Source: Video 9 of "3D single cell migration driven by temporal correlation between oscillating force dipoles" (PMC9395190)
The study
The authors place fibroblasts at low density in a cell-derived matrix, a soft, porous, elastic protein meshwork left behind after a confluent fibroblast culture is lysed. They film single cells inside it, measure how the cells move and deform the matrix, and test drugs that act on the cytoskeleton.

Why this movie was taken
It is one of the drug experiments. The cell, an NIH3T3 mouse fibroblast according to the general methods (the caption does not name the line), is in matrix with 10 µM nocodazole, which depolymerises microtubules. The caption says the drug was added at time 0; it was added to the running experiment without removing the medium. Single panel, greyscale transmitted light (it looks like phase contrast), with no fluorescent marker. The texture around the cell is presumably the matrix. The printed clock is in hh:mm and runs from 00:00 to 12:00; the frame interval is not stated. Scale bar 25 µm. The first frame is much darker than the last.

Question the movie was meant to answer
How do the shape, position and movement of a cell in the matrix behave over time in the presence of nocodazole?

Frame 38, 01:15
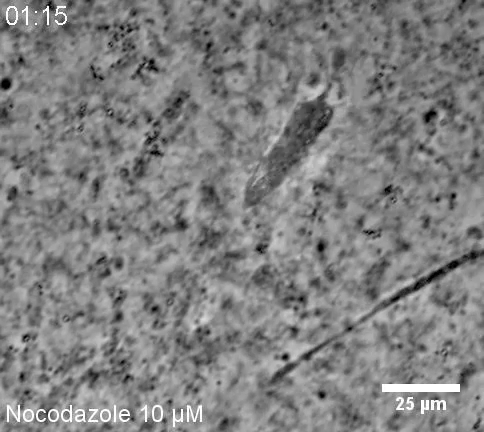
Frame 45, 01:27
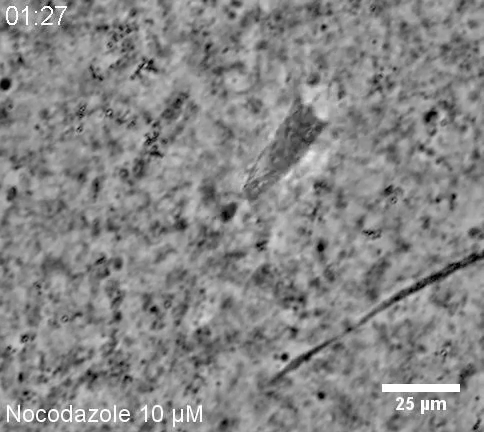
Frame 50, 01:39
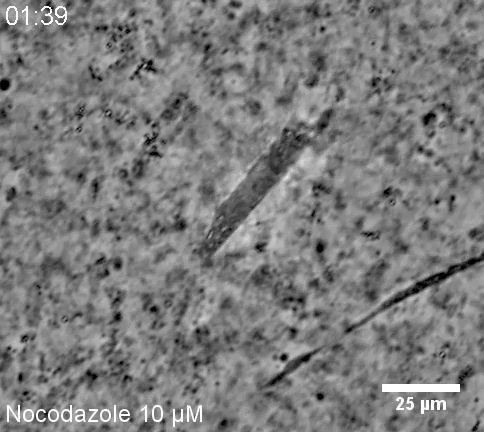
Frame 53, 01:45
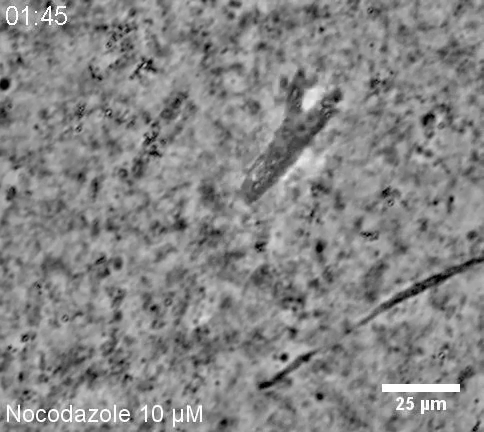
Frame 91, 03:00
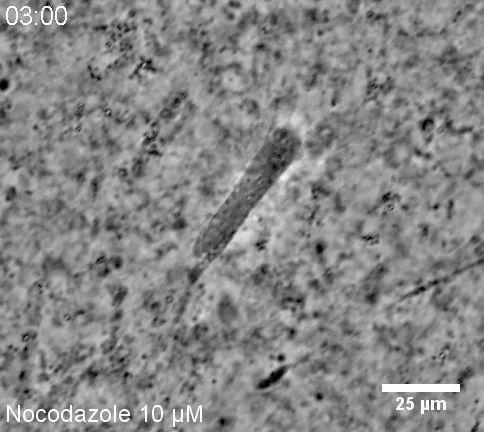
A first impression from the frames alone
Slow alternating two-ended beat (about 30 min per end) that later speeds up and loses its fixed order. Seen: after 01:15 the ends extend in turn. Upper extensions come near 01:18, 01:48, 02:21 and 02:42, and lower ones near 01:36, 02:00, 02:30 and 03:00, while the body stays put. The beat stops at 03:30-04:06. When it returns after 06:42, intervals between lower extensions shorten (about 33, 21, 15 min) and both ends can be out together. Known: microtubule-depolymerised cells can show actomyosin shape oscillations, often minute-scale in rounded or poorly attached cells. Inference: an oscillator at each end may keep running without microtubules, and what is lost may be the stable phase relation between ends that gives net movement. The few cycles were picked by eye, so the period is provisional.

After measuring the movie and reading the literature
A drugged fibroblast seesaws, then loses its rhythm
In one fibroblast kept in a drug that dissolves microtubules, the two ends pushed out in turn, each about every 28 minutes for four cycles, then paused and later resumed irregularly; whether the drug causes this is untested.

What is missing comes first. This is one cell. The files hold no second nocodazole cell, no pre-drug hour, no untreated stalled cell and no ROCK inhibitor test, so neither generality nor dependence on the drug can be judged.

Within that limit, the first reader saw something real. After removal of repeated frames, 241 images at 3-min spacing remain. From 78 to 180 min, 8 of 8 extensions alternate between the ends: upper at 78, 108, 138 and 162 min, lower at 96, 126, 153 and 180 min. A weak lower event at 204 min breaks the order. Each end repeats every 24-30 min. Correlation between ends is -0.48 at zero lag and +0.74 at 18 min. Only 2 of 500 surrogate pairs matched the alternation score, window search included, although that score was designed after seeing the data.

Several measurements are less kind. Order alone gives p=0.07. The lower trace has no autocorrelation peak, because two of its four events dominate. A second measure, darkness along the axis, did not show the antiphase; halo may explain this. No 28-min matrix rhythm emerged.

The note needs three corrections. The outline shifts with the beat rather than staying in place, most clearly in 2 of 4 lower events. The later phase is irregular rather than faster: lower intervals run 30, 21, 15, 21, 12 and 45 min, with order at chance. And a second pause, near 339-390 min, was missed.

A single polarity flipping along a fixed axis is the simplest reading, about 50% likely; two coupled clocks or a lucky run remain open. The claim that lost phase order explains the stall does not fit the first bout, when order was strongest. Nor can I say that a perfectly reciprocal beat explains it: lower follows upper by 15-18 min, upper follows lower by 9-12 min.

Among five other movies, a nucleus-free fragment goes back and forth more slowly. Untreated migrating cells show no comparable beat by eye, but their ends could not be traced well, and those of Video 5 were slowly anticorrelated.

The source paper already describes forward-backward movement in this movie and suggests that microtubules couple the ends. Its figure gives an 11-min matrix period, from traces that need be only 30 min long. Two-ended oscillation and seesaw protrusions are known elsewhere. New here are only the timing, the alternating order and its later loss, in one cell.

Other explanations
1) Two clocks, one per end, mechanically coupled (tension, shared volume, matrix recoil): about 25%. For: the paper's two-dipole picture, uneven lag, later both ends out together. Against: alternation is ordered from the start. Timing alone cannot separate this from one flipping polarity.
2) Irregular protrusions that happened to alternate: about 20%. For: 4 cycles, order test p=0.07, later stretches at chance, score chosen after seeing the data, on-axis measure negative. Against: 2 of 500 surrogates and 0 of 159 shifts reach the score.
3) Imaging artefact (drift, focus, exposure, repeats): under 5%. Exposure settles by about 60-90 min, drift is under 1 µm, repeats removed; opposite changes at the two ends are not expected from defocus.
Cross-cutting, not exclusive of the above: (a) normal behaviour of a stalled cell here, unrelated to nocodazole: cannot be excluded, no untreated stalled cell or pre-drug segment; (b) later change from adaptation or drug loss: untested.

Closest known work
Nearest, opened: PMC9395190 (source). Same: this cell, forward-backward motion after nocodazole. Left as new: the timing (about 28 min per end), the alternating order, the pauses and the later disorder, in one cell.
PMC11062138 (opened by keyword), review of cells on 1D lanes. Same: a non-migrating 'spread oscillatory' state with both ends oscillating, and periodic motion of zyxin-depleted HT-1080 cells on fibres in 3D (Fraley 2012, modelled by Camley 2013; originals not opened). Differs: perturbation, cell, setting.
PMC12757058 (opened by keyword). Same: seesaw oscillations between competing protrusions. Differs: branched cells at junctions, no nocodazole.
Abstract only: PMC7380942 (Rac/Rho oscillations and waves), PMC4275901 (suspended 3T3 force fluctuations), PMC2808253 (nocodazole-treated T cells lose stable polarity).
Cortical oscillation after microtubule loss is established knowledge from memory; search did not retrieve it.

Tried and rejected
On-axis darkness as a second measure: went against the antiphase (r=+0.14 at zero lag, rank 0.74), plausibly through halo from off-axis extensions, not proven. Whole-cell tip tracing: noisy, clipped, saturated after about 450 min; used only for midpoint spread. Matrix patch tracking: no 28-min rhythm. Renewal null: given no weight. Tracing of Videos 5, 7 and 10: jumps from segmentation and brightness; Video 5's anticorrelation (-0.58) may be slow translation but cannot be dismissed; Video 7 reached -0.26. Two scripts failed and were rerun. The earlier claims that neither end leads and that a strictly reciprocal beat explains the stall were dropped, because gaps are consistently 15-18 and 9-12 min. Searches did not return the zyxin and cortical-oscillation originals.

